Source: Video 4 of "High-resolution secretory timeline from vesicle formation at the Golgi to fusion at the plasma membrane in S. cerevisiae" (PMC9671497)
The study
The authors use fast live-cell spinning-disk microscopy of budding yeast to time when individual proteins of the late secretory pathway come and go as secretory vesicles form, travel into the growing bud and fuse with the plasma membrane. Each protein is tagged in the genome and expressed from its own promoter.

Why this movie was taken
It belongs to the part where proteins are imaged one at a time. The cells are diploid yeast with both copies of Sec1, an SM (Sec1/Munc18) family protein needed for vesicle fusion, tagged with the fluorescent protein mNeonGreen. There is one panel and one channel, displayed as dark signal on a light background. Each timepoint is a sum projection of six planes (50 ms each) taken through the part of the cells nearest the coverslip under continuous laser excitation, about 350 ms per timepoint. A two-frame rolling average is applied. The printed clock runs from 0.049 to 26.024 s; playback is 4x. Scale bar 2 µm.

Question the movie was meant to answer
Where in the cell is Sec1 found, and how does its local signal change over seconds?

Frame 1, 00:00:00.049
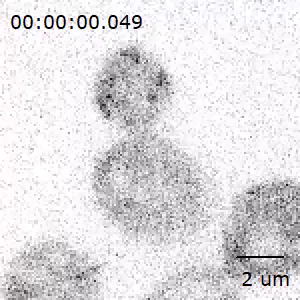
Sec1 in this yeast is split between a diffuse pool throughout the cytoplasm and patches at the cortex of the bud, where the cell is growing. From other work, secretory vesicles leaving the Golgi are carried by the myosin Myo2 along actin cables into the bud and tethered to the plasma membrane by exocyst. The vesicle SNARE Snc1/2 then pairs with Sso1/2 and Sec9 on the plasma membrane. Sec1 binds and supports these SNARE complexes, so a local gain of Sec1 probably marks a site preparing for fusion, and its loss would mark release around or after fusion. The movie asks where such gains occur and how many seconds they last.

At the start, the bud is already large, about 3 µm across on a mother of roughly 4.5 µm. Its Sec1 patches lie at the far tip and along both flanks rather than in one tip cap, which suggests that exocytosis is spread over the bud surface, as in isotropic growth. The mother holds mostly diffuse Sec1, with paler areas that may be vacuoles excluding it, and the neck shows no Sec1 band, so secretion has probably not yet redirected there for cytokinesis. With so few photons, single dark specks cannot be called fusion sites; only persistence across frames can show that.

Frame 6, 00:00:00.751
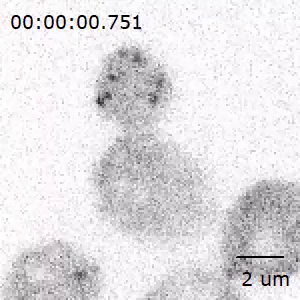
Sec1 is being held at particular places on the bud cortex, because the patches at the tip and on both flanks are still in nearly the same positions 0.7 s later. Free Sec1, about 110 kDa with its tag, should diffuse out of a spot this size in tens of milliseconds, so the sites must keep binding it, probably through SNAREs or exocyst at tethered vesicles. Individual molecules could still be exchanging. Roughly half a dozen puncta now stand out, partly because averaging has reduced the noise. Vesicles are smaller than the resolution limit, so each punctum could be one vesicle or several.

On one flank, the part of the patch nearest the neck has faded while Sec1 remains concentrated just above it; this could be release, a small shift or noise. A neighbouring cell also keeps one Sec1 focus near its edge, perhaps a local secretion site. The mother's Sec1 remains diffuse and the neck still lacks a band.

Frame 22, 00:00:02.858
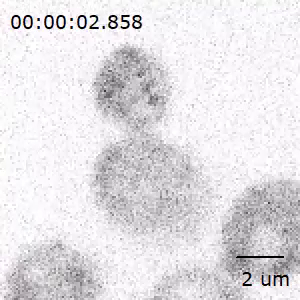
Sec1 is leaving some bud sites while staying at others over about two seconds, so its cortical pattern is a turning-over set of sites. The focus near the tip stays compact until about 2.2 s, then weakens. On the flank with the strongest foci, Sec1 holds sharp spots until about 1.8 s, then spreads into a broader, fainter patch. On the opposite flank, the outer patch fades by about 1.5 s, but the focus nearer the neck has stayed within about 0.1 µm of its place since the first frame. From about 2.2 s a second, new focus joins it, about 0.5 µm toward the tip.

Loss of a focus could be Sec1 release around fusion as SNARE complexes finish their work, but with no vesicle marker that is a guess. A vesicle moving or leaving the six imaged planes would look similar. Bleaching alone is unlikely, since the bud's diffuse Sec1 dims by only about 6% in this time. The neighbour's focus has also become diffuse, while the neck still gathers no Sec1.

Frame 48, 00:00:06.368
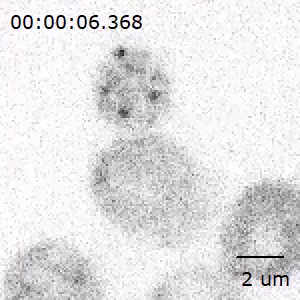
Sec1 is now being recruited into discrete sites on the bud, and the sites rise and fall at different times. The longest-lived focus is the neckward member of the inner pair, held at nearly the same place since the start. After a dip around 2.9 s it strengthens from about 3.6 s, is strongest around 5.0 to 5.7 s and is weaker by 6.4 s; its partner has faded. On the opposite flank, the diffuse patch condenses into a small focus by 4.6 s. A tip focus builds gradually, a weaker one lies just behind it from 4.3 to 6.0 s, and by 5.7 s a new one stands out closer to the neck, on ground that held only diffuse Sec1.

Gains under continuous illumination cannot be bleaching, and fixed positions favour binding at docked vesicles, probably as SNARE complexes assemble. The longest-lived focus may be several vesicles in succession, as its dip and second rise suggest, or one vesicle: an earlier study with about 1 s resolution put tethering in budding yeast at about 18 s before fusion (PMC6277416). Arrivals from the tip to near the neck strengthen the case for dispersed secretion. The mother cortex and neck gain no comparable site.

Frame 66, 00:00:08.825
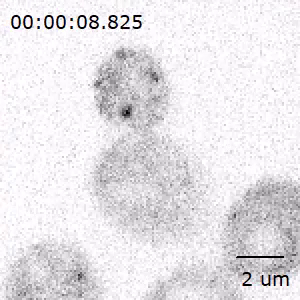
The bud's secretory sites are cycling out of phase, with some shedding Sec1 while others load it. The site nearest the neck keeps gaining Sec1, is already compact by about 6.7 s, peaks near 8.5 s and still holds it at 8.8 s, roughly 3 s after it first stood out. The strong focus on one flank instead loses half its Sec1 by about 7.1 s and is gone by 8.1 s. A site about 0.85 µm farther toward the tip on that flank, faint from about 6.0 s, strengthens from 7.4 s. On the opposite flank, Sec1 peaks around 7.1 to 7.4 s and blurs by 8.1 s; the tip focus is strongest near 7 s and falls to about half by 8.8 s.

Sec1 gaining at one site while it is lost from others argues against a bud-wide focus drift or bleaching, and favours local binding and release, probably tied to SNARE assembly and fusion of individual vesicles. The tipward site was already present while the older one still held Sec1, so it is more likely a second vesicle than the first one displaced. The neighbour's focus has regathered at about the same place, suggesting repeated local use. Neither the neck nor the mother's cortex gains a lasting site.

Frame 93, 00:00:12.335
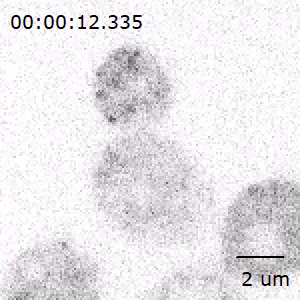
The bud has released most of the Sec1 from its strongest site, the one nearest the neck, and now binds Sec1 at many weaker sites, mostly along one flank. The strong site stays compact until about 9.2 s, stretches into a short streak toward the bud interior by 9.9 s and drops below half its peak by 10.2 s. Counting from its appearance near 5.7 s, it lasted about 4.5 s. The inner end of the streak does not empty with it: a weaker Sec1 focus about 0.35 µm away stays through 12.3 s. A second vesicle docked beside the first would explain this best, though one vesicle moving there is possible; Sec1 merely spreading after fusion should not stay focal.

As the strong site declines, Sec1 condenses at the adjacent bud edge from about 10.2 s and stays there through 12.3 s, while a patch builds just behind the tip. Farther up the same flank, an edge focus that stands out by 9.2 s is joined by two others, making a row about 0.45 µm apart at 10.6 to 11.3 s that weakens by 12.3 s. The opposite flank loses its focus by about 10 s. A second neighbour holds cortical foci that fade by 12.3 s, so such turnover is not unique to this bud. The neck still gathers no Sec1.

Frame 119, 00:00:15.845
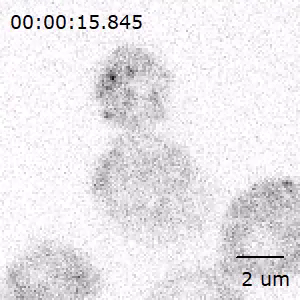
The bud is loading Sec1 onto a new cortical site on one flank while sites near the neck let it go or shift. On the flank, the loose patch of 12.3 s condenses by 13.4 s and strengthens to about 15.5 s, becoming the bud's strongest focus, and it is still compact at 15.8 s. Filling over nearly 2 s suggests that many Sec1 molecules bind progressively, probably at one tethered vesicle or several close together.

Near the neck, the inner focus left by the earlier streak regains Sec1 at 13.0 to 13.4 s and fades by about 14.4 s. The edge site is strongest near 14.1 s and leaves its place by 14.8 s, roughly 4.5 s after it appeared, but Sec1 then gathers about 0.3 µm farther up the same edge and is still there at 15.8 s. This could be a neighbouring vesicle taking over or the same vesicle moving, so 4.5 s may understate how long one vesicle holds Sec1. It resembles the stay at the earlier strong site.

Just behind the tip Sec1 keeps a focus throughout, and another at the tip itself holds until about 15.1 s. One neighbour loses its edge focus by 13.4 s and another gains one by 15.1 s. The neck still has no Sec1 band.

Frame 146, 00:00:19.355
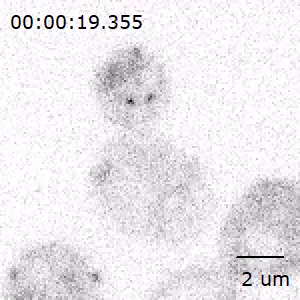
The bud has shifted its strongest Sec1 binding from the flank to two sites in its neckward half. The flank focus weakens by 16.2 s, is below half by 16.9 s and becomes a broad patch by 17.6 s, so it emptied about as slowly as it filled. The two new sites lie about 0.9 µm apart. One holds faint Sec1 continuously from 16.2 s and condenses by 18.7 s; near the other, only shifting specks appear at first, and a steady focus forms from about 17.6 to 18 s. Both are sharpest at 19.4 s. This gain over about two seconds or more, while diffuse signal pales probably through bleaching, favours progressive binding, perhaps as SNARE complexes assemble. They lie inside the bud outline, probably on membrane facing the coverslip. The earlier-starting one is within about 0.2 µm of the long-lived focus of the first 7 s, so this spot may be used repeatedly.

The shifted edge focus near the neck lasts to about 16.9 s. The mother also keeps a broad edge patch throughout; a second broad band across its pale interior has become clearer too, which favours cytoplasm squeezed beside a vacuole over cortical binding. One neighbour gains two edge foci by 18.7 s. The neck still has no Sec1 band.

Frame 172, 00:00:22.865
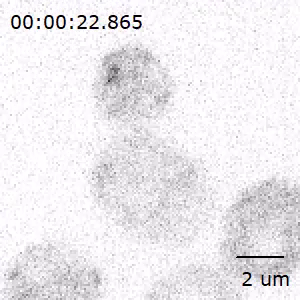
The bud has emptied both neckward Sec1 sites and is gathering Sec1 again on the flank nearer the tip. Both sites still hold Sec1 at 19.7 s, but they empty differently. One drops below half by 20.4 s, about a second after its peak and roughly 3 s after it formed; the other fades more slowly, to about half by 21.1 s, after nearly 5 s. Sec1 therefore need not leave in one abrupt step. Fast loss could mark fusion as SNARE complexes are dismantled, and slow loss could mean several vesicles or gradual unbinding, though frame averaging blurs the exact speed and a vesicle moving away is possible.

On the flank, Sec1's broad patch condenses from 20.4 s, is strongest at 21.1 to 21.5 s, softens at 22.2 s and gathers again by 22.9 s. It is drawn out over about 0.6 µm, more than one vesicle should appear, so several probably sit there together. One neighbour keeps both of its paired edge foci through 22.9 s, dimming little more than its diffuse Sec1, so some sites hold Sec1 for at least 4 to 5 s. The neck still has no Sec1 band.

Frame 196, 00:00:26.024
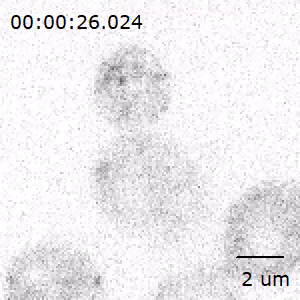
The bud has lost about half of the Sec1 concentrated on the flank and then gathered it again in almost the same place, so this cortex appears to be reused for secretion. The site keeps its strong focus to 23.2 s and disperses into a loose patch by 23.9 s, about 3.5 s after it began to condense, but the region never falls to the bud's average level. Sec1 regathers there from about 24.3 s, strengthens at 25.3 s, and by 26.0 s is split between a loose patch and a small spot slightly farther inside the outline. Successive vesicles reaching a region rich in exocyst could explain this, as could a cluster of vesicles fusing one by one.

On the opposite edge, a Sec1 spot shows at 23.9 to 24.3 s and another, nearer the tip, at 26.0 s; both are too brief to call sites. A neighbour's two edge foci are still there at 26.0 s, at least 7 s after they formed, so long holding or repeated use also occurs. The mother's edge patch persists without cycling, unlike bud sites, and the neck never gained a band. Over 26 s, Sec1 has concentrated mainly at scattered bud sites, many lasting a few seconds, consistent with a role around vesicle fusion, though fusion itself was not visible.

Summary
Yeast buds grow by fusing secretory vesicles with their plasma membrane. From other work, Myo2 delivers the vesicles, exocyst tethers them, and Sec1 supports the SNARE complexes that drive fusion. Here Sec1 is partly diffuse in the cytoplasm and partly held at scattered sites on a large bud, which suggests dispersed growth rather than growth from one tip cap.

These sites turn over out of phase. Early tip and flank foci weaken by 2.9 s, while one inner focus stays in place for about 7 s and is strongest near 5.3 s. A site near the neck stands out at about 5.7 s, peaks near 8.5 s and drops below half by 10.2 s, leaving a weaker focus beside it. A row of foci then lines one flank edge at 10.6 to 11.3 s. A flank site fills between 13.4 and 15.5 s and disperses by 17.6 s. Two sites in the bud's neckward half peak together near 19.4 s and fade by about 20.4 and 21.1 s. The flank then gathers Sec1 twice more, from 20.4 and 24.3 s. The neck never forms a band. Sec1 probably binds at tethered vesicles and leaves around fusion, but neither vesicles nor fusion are visible.

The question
The movie answers where Sec1 is clearly, and how its signal changes partly. Sec1 is diffuse in mother and bud, and concentrates at small sites mainly on the bud, at its tip, along its flanks and toward the neck (0.049, 2.858 and 12.335 s). Neighbouring cells show edge foci too (19.355 s). Local signal typically rises over about two seconds and falls over one to two; the better-followed bud sites last roughly 3 to 5 s, with some positions occupied for 7 s or more. The paired sites are good examples: sharp at 19.355 s and largely emptied by 21.1 s. Noise, frame averaging, bleaching and crowding blur exact lifetimes, and one channel cannot link loss to fusion. An earlier study put tethering in budding yeast at about 18 s (PMC6277416), so these lifetimes alone do not say what part of tethering Sec1 covers.

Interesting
1. The paired sites peak together but empty differently: one loses half its Sec1 in about a second, the other takes nearly two. Fast loss could be collective release at fusion; slow loss could be several vesicles or gradual unbinding. Confidence is moderate for the difference and low for the cause, and the shared peak may be chance. Many single-vesicle traces, with a vesicle marker such as Sec4, would test this.

2. Some places on the bud are used again. One flank region loses about half its concentrated Sec1 by 23.9 s and regathers it from 24.3 s; one paired site forms at 16.2 s within about 0.2 µm of the focus that emptied by 8.1 s. Lasting exocyst or active Rho GTPases could make preferred sites, a vesicle cluster could be fusing one by one, or some overlap may be chance. The same study shows a Sec4 movie described as multiple vesicles tethering at one unresolvable location. Confidence is moderate for reuse and low for the cause. Imaging Sec1 with Sec3 or active Cdc42, and comparing site spacing with random placement, would help.

3. The mother keeps a broad edge patch from start to end without cycling. It becomes clearer relative to the rest of the mother, as does a second band in the mother's interior, so cytoplasm squeezed beside a vacuole is more likely than weak Sec1 binding. Confidence is high for persistence and low for binding. A vacuole marker, free cytosolic fluorophore and FRAP would separate these.

